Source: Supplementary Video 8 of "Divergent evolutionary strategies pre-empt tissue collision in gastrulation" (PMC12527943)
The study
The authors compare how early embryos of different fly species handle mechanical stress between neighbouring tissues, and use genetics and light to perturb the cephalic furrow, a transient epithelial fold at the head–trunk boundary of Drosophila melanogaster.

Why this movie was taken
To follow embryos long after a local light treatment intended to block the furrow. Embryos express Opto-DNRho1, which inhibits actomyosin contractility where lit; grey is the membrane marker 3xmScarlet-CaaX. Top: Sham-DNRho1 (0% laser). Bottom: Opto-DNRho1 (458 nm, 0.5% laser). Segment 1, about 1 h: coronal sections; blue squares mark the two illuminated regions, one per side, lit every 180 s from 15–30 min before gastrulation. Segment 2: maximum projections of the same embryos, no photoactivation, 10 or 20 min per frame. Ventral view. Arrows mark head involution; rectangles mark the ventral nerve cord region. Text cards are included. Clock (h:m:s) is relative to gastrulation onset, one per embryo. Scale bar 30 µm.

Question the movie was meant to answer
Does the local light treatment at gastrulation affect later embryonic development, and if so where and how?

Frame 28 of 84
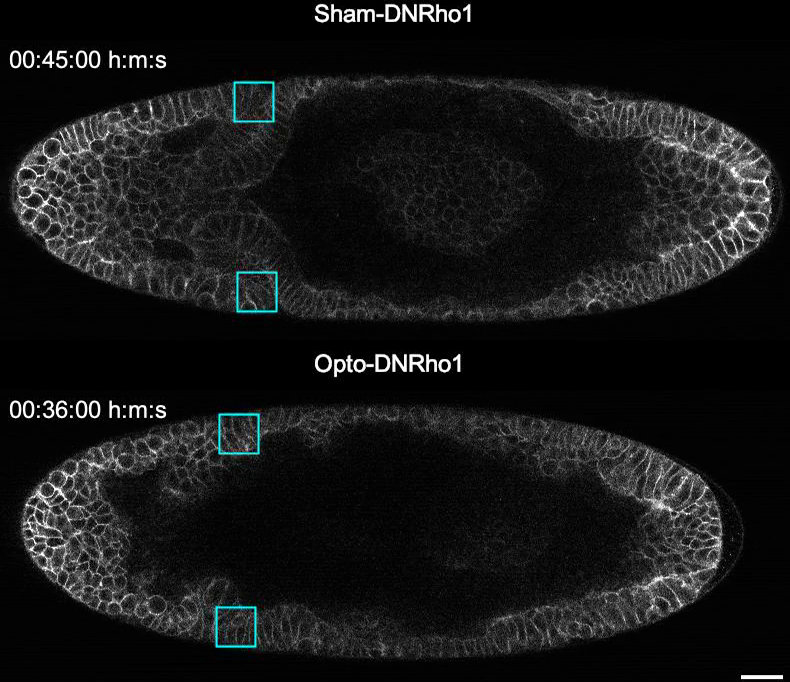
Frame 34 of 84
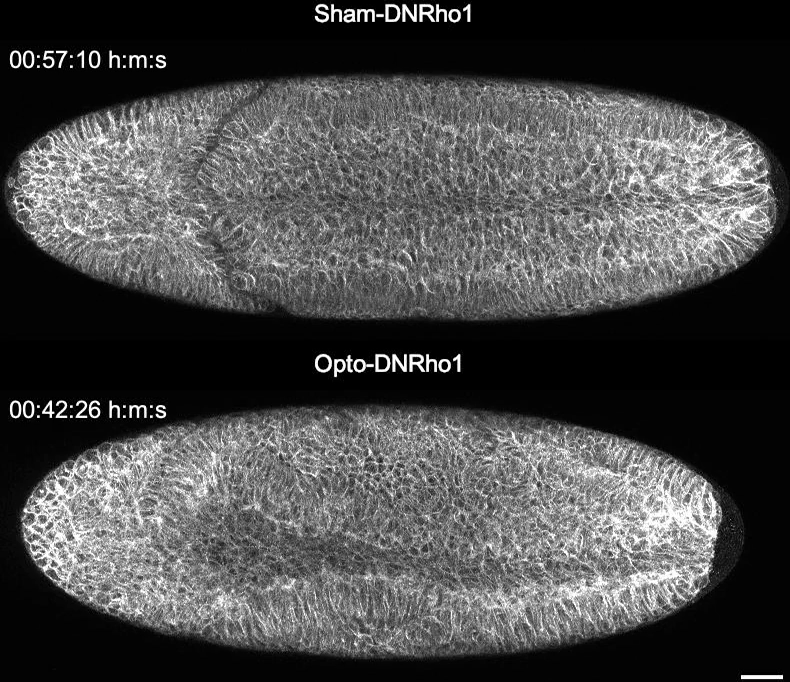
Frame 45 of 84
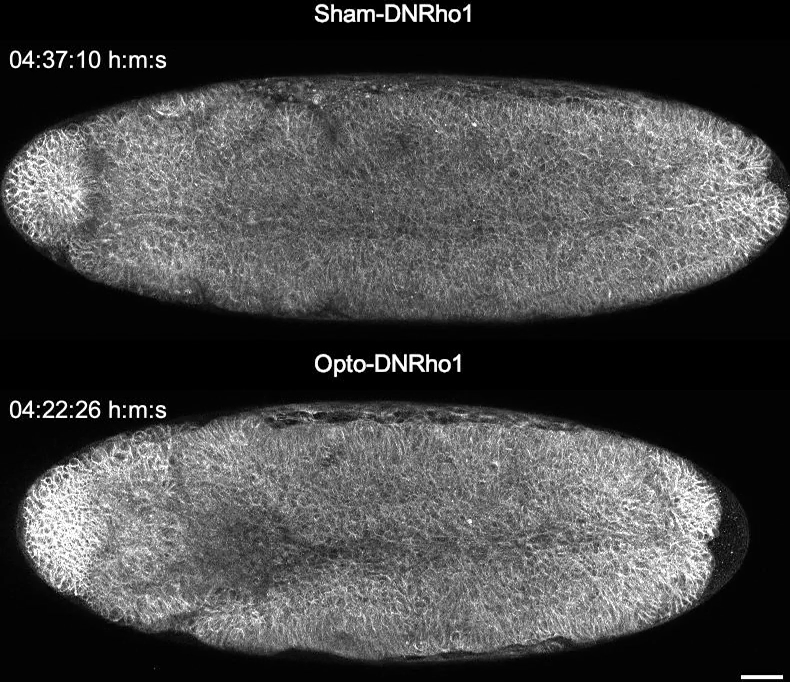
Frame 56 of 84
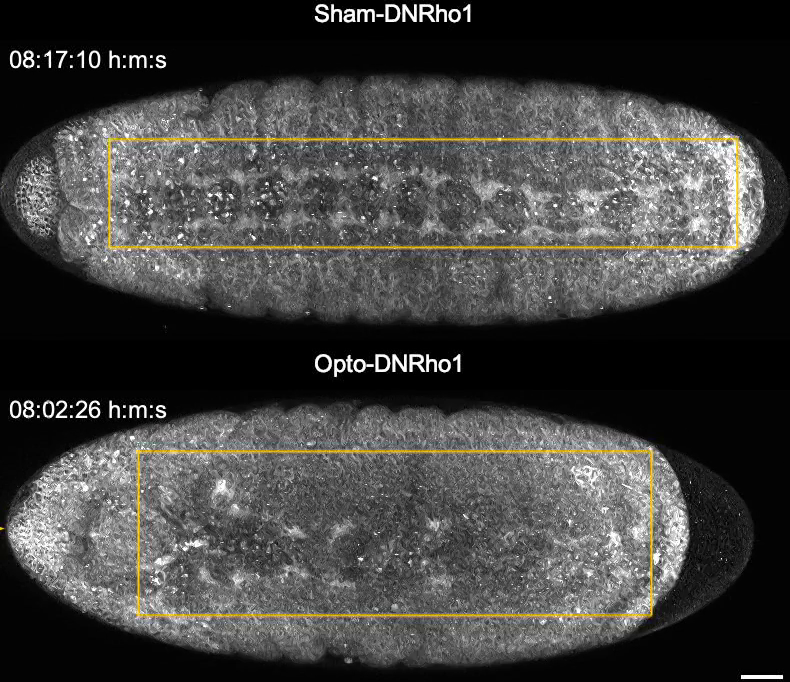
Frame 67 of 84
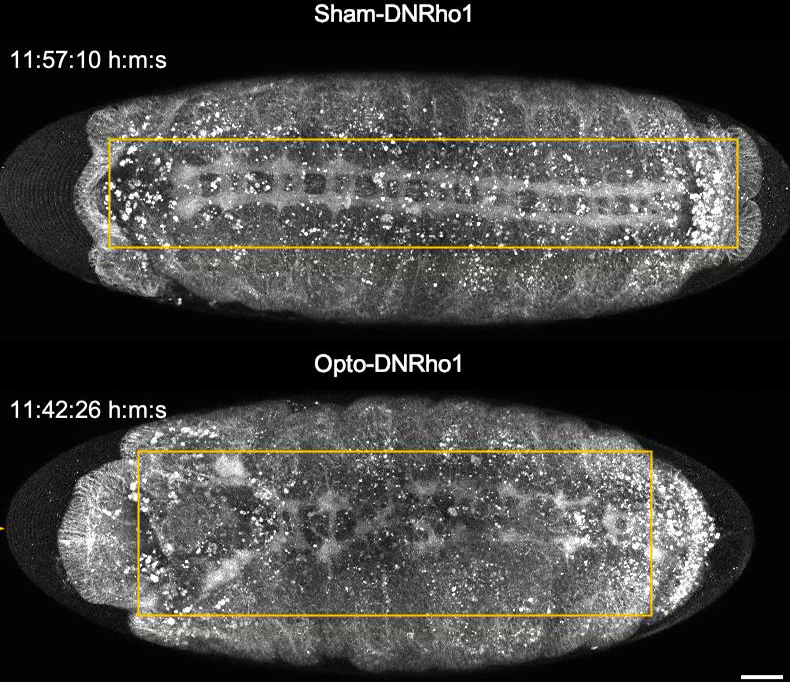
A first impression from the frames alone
A dim ventral patch develops hours after the light is off, where the later nerve cord is disordered. Frames: mild dimness at 0:42 largely fades. A patch then darkens from about 2:22–3:02, is sharpest at about 5:22–6:02, gathers bright particles and fades by 7:42. The sham shows no local patch, but its whole cord region becomes a dim band with bright particles by 7:17, so the treated patch looks like an early, local version of that state. Inference: ventral ectoderm may have thinned, sunk or lost cells early, for example through premature neuroblast ingression or tissue buckled inward. The patch lies between the lit squares rather than inside them, so it could be a mechanical consequence at a distance.

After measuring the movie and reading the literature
Dim belly patch level with the lit spots
In the one light-treated fly embryo filmed for hours, a dim patch deepens on the belly midline level with the two lit spots, growing from a broad depression already there at 42 minutes, and a second movie suggests the light itself may have weakened the midline there, although cause and tissue structure are untested.

What could not be tested comes first: there is no z-data, no second late ventral movie, no ventral view of this embryo during the light, and tissue cannot be followed at 20 min per frame. One treated and one sham embryo carry the late finding.

Seen: the patch is real in that one embryo. Its brightness relative to the flanks falls from 0.87 at 1:42 to 0.53 at about 6:10 and recovers to 0.74 by 7:42, while flanks stay stable. The sham has no comparable local minimum at f46-50. But it does not appear out of normal tissue hours later. At 0:42 a broad, sharply bordered wedge of small dim cells already occupies the anterior midline, and the dip there is 0.65-0.69 in all ten frames f34-f43 against 0.77-0.84 in the sham. The rest of the opto midline is also slightly deeper than sham. Particles are not enriched when the patch is darkest. It lies at 33% of length and the lit squares at 30%, so it is not safely 'at a distance'.

Inferred: a sunken, thinned or incompletely covered ventral surface beginning at gastrulation, about 55%. Optical depth or stack limits remain at about 25%; relative fine contrast does not show missing cells.

Cause: Video 7 gives a lead, one embryo per condition and with the weaker 405 nm protocol. When the trunk midline is constricting strongly (1.44-1.85 of flank), the opto midline between the squares is not (1.04-1.10 at 20-34% length), where the sham has its anterior focus (1.34 at 26%). A btd embryo, furrow-less without light, still constricts anteriorly by eye. This fits light spilling onto the midline from a high-aperture one-photon beam more than furrow loss alone. Against it: stages are not perfectly matched, the anterior midline catches up and closes, no wedge follows in Video 7, and the tool's authors report confined recruitment. The long-term movie used about five times the power, but its ventral furrow was not shown.

The paper prints this embryo in Fig. 4e with the patch visible and undescribed; it scores nerve-cord defects in 80% of 25 treated against 31.4% of 35 sham and gives no mechanism. I cannot link the patch to those defects beyond co-location in one embryo. Nearest known work is the tool paper PMC8896829 on directly lit ventral cells; ventral epidermal tears that can reseal are known genetically.

Deciding tests: ventral views and membrane-recruitment readout at the midline during 458 nm light, reslices at 1-6 h, two-photon or displaced squares, and the same late view in eve1KO or btd embryos.

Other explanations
1) Optical, about 25%: surface outside the z-range, deeper, or tilted. FOR: only maximum projections; both embryos dim mid-body; relative fine contrast does not show missing cells. AGAINST: stays in place about 5 h, joins the groove, flanks stable. 2) Early local version of the normal cord look, or early neuroblast ingression, about 15%. FOR: sham cord becomes a dim band (0.75-0.83 at 6:57-7:57). AGAINST: starts 3-4 h earlier, one level only, not particle-rich when darkest. 3) Local death, phototoxicity or weak genotype (36% hatching when mounted without light), about 5%. AGAINST: no debris excess through 6:42; embryos with widespread death were excluded. 4) Bleaching or display scaling: rejected.

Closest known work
Nearest: PMC8896829 (opened by keyword): same tool; lit ventral cells fail to constrict, unlit ones still fold, recruitment confined to the ROI; short-term, directly lit. Left as new: a possible midline effect when only the flanks are targeted, and a persistent later depression at that level, n = 1. PMC12527943 (source): same embryo, scores splayed cord and midline distortion, patch undescribed. PMC12527948 (opened by keyword): companion, ectopic folds; no late patch in passages returned. PMC4683098 (opened by keyword): CRY2 ventral furrow inhibition; two-photon used to limit light scattering; local inhibition of a ventral group can stop furrowing; no late follow-up. PMC5829512 (opened by keyword): crumbs-rescue embryos whose ventral epidermis tears or later reseals; genetic and broad, not local after light. Other hits seen as titles/openings only.

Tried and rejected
Bleaching/scaling. Chance local minimum. Particle gathering in the patch. Repeat of the 0:42 wedge in Video 7: came out negative. Loss of fine contrast as proof of missing epithelium: dropped, relative contrast hardly changes. Missing anterior tissue in the opto coronal section (17.5 vs 33): dropped, sham furrow folds fill that window, planes may differ, and opto coronal frames repeat from 0:36 (f25-28). Video 7 frames 3-5 in a check are blank or before constriction and were not used.

